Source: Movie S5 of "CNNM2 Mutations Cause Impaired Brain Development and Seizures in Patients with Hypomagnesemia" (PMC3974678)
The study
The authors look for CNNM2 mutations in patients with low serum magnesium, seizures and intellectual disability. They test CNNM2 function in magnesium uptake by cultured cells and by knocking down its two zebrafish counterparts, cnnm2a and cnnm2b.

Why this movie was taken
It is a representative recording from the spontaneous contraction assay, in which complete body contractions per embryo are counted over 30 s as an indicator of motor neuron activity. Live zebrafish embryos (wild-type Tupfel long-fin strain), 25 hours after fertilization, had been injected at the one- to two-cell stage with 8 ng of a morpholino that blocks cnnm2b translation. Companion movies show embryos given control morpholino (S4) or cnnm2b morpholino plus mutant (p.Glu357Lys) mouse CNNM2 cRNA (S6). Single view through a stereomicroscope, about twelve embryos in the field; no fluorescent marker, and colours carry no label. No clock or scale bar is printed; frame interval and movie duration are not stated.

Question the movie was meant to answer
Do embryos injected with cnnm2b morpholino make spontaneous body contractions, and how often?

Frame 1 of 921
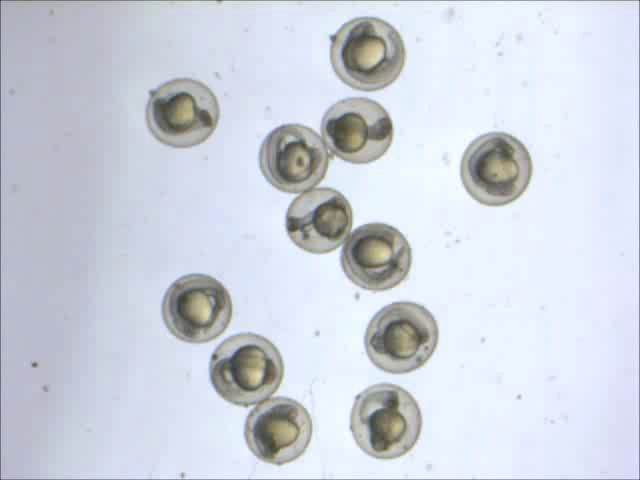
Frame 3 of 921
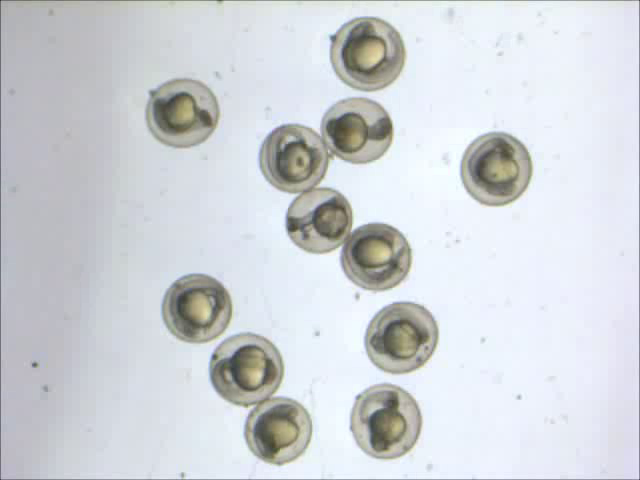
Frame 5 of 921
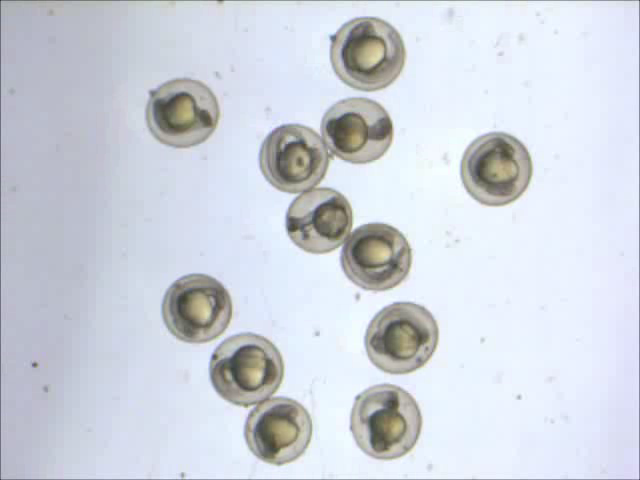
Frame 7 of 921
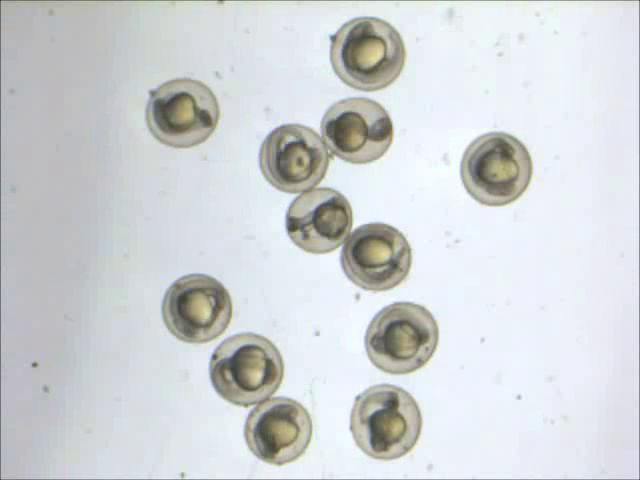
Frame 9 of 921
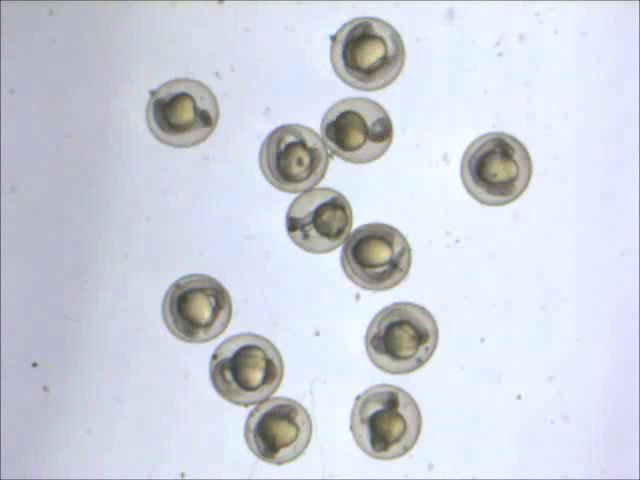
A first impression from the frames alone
Cnnm2b morphants coil repeatedly, apparently more often than controls. Frames: every embryo contracts at least twice, in brief episodes with long rests, and activity continues to the last frame. The earlier scoring gave 44 episodes here against roughly 14 in the control-morpholino movie. Established: spontaneous coiling normally declines at this age, and low external magnesium tends to raise neuronal excitability. Inference: the knockdown may leave the spinal circuit more excitable, which is notable beside seizures in patients. A developmental delay or morpholino toxicity would predict the same count.

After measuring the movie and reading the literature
Cnnm2b knockdown embryos coil more than controls
In this clip all 12 one-day-old zebrafish embryos with the gene cnnm2b knocked down twitch at least twice, at least twice the average rate of the 12 control embryos, which the source paper already counts, plots and interprets.

Zebrafish embryos one day old coil spontaneously, driven by a simple circuit in the spinal cord. The first reader noticed that embryos injected with cnnm2b morpholino coil repeatedly, apparently more often than controls.

What cannot be tested here comes first. Developmental stage cannot be read from these small, randomly oriented embryos, nothing was recorded from neurons, and each condition is one clip of one dish. The cause is therefore open.

The observation itself is right. I tracked every chorion and measured movement inside it. In S5, 12 of 12 morphants contracted at least twice, with 44 episodes at the middle threshold. At the strictest threshold this becomes 11 of 12. In S4, 12 control-morpholino embryos made 10 to 18 episodes, and four made none even at the most lenient threshold. Yet about half the controls also contracted twice or more at lenient thresholds, so individuals overlap. The ratio runs from 2.4 to 6.3, and the larger values arise partly because control twitches in S4 are smaller; about 2.4 to 2.8 is the fairer estimate. The difference survives all ten counting rules tried. Frame strips confirm real body coils and show a weaker control twitch that is still detected. Repeated frames, zoom and a knock to the dish do not explain it.

The five companion clips agree: both controls lowest, both morphants higher, morpholino plus mutant RNA highest. The last step shrinks greatly when near-continuous movement is merged.

None of this is new. The movie illustrates a result that the source paper states in its abstract and plots in Figure 7E-F: about 1.7 contractions per 30 s in controls and 3.6 in morphants, n = 30. My morphant mean, 3.67, falls on that bar. The authors also propose hyperexcitable motor neurons, and already tested wild-type rescue, the patient mutant and magnesium. PMC7492806 cites the finding as known.

The interpretation is only partly supported. Its magnesium hint is contradicted at whole-body level: morphants have control-like magnesium at this age, and 25 mM magnesium does not clearly calm them (Fig 7C, E). Delay remains the main rival, because younger embryos coil more and I found no stage matching in the Methods passages read. Wild-type RNA rescue weakens nonspecific toxicity but would also correct a delay caused by loss of the gene. Cnnm2 knockout mice have brain malformation, which does not decide the matter.

Counts in a stable cnnm2b mutant, matched by head-trunk angle, with motor neuron recordings would decide it. As a finding from this movie it is real, ordinary and already published.

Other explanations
1) Developmental delay, the main rival and not testable here. Established: coiling begins at about 17 hpf, peaks near 19 hpf and continues until about 27 hpf (review passage, a check, whose own assay puts the first peak near 24 hpf). A younger embryo would coil more. For: no stage matching by somites or head-trunk angle found in the Methods passages read; larger coils in S5 than S4. Against, weakly: Fig 7A heads do not look grossly younger; wild-type RNA rescues, though it would also correct a gene-caused delay. About 35%. 2) Morpholino toxicity or off-target effect: against, same-dose control MO and wild-type RNA rescue; for, no p53 co-morpholino or mutant seen. About 15%. 3) Low magnesium: against, body Mg at 25 hpf is equal in morphants and controls (Fig 7C), and 25 mM Mg raises body Mg without clearly lowering the count (Fig 7E). About 5%; local or intracellular shortage untested. 4) Counting artefact, repeated frames, zoom or vibration: excluded for S5 against S4 as the whole cause, though threshold choice changes the ratio from 2.4 to 6.3. 5) Dish temperature or recording time: not testable from the files.

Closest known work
PMC3974678 (source, opened): same observation and same hyperexcitability reading, with rescue and Mg supplementation; nothing is left as new. PMC7492806 (opened passages): cites the source's increased contractions; its own splice-blocking cnnm2a/b morphants were measured for larval blood flow, and I found no coiling count. PMC8050252 (opened passages): Cnnm2 knockout mice have low serum Mg and exencephaly in 36% of embryos; supports a brain-development role; I saw no coiling-type assay. PMC10293418 (opened passages): time course of normal coiling. PMC8374338 (opened passages): automated coiling count at 25 +/- 1 hpf. Neither concerns cnnm2 in the passages read.

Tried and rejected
Whole-field differencing cannot count per embryo. The first per-embryo trace had 4-frame spikes from 1-pixel tracker jumps; they vanished once small shifts were allowed. My first statement of 'two to four times' was too tight: the ratio is 2.4-6.3 by threshold. Dish-wide synchrony: none in S5. Change over time: S5 has 17 onsets in the first half and 26 in the second, S4 13 and 5; one clip each, not interpretable. Larger coils as a separate phenotype: rejected because S1 overlaps and orientation affects size. Staging: not attempted; resolution and random orientation in the chorion do not permit it. A search for a stable zebrafish cnnm2 mutant with a behaviour test returned none (one search only).

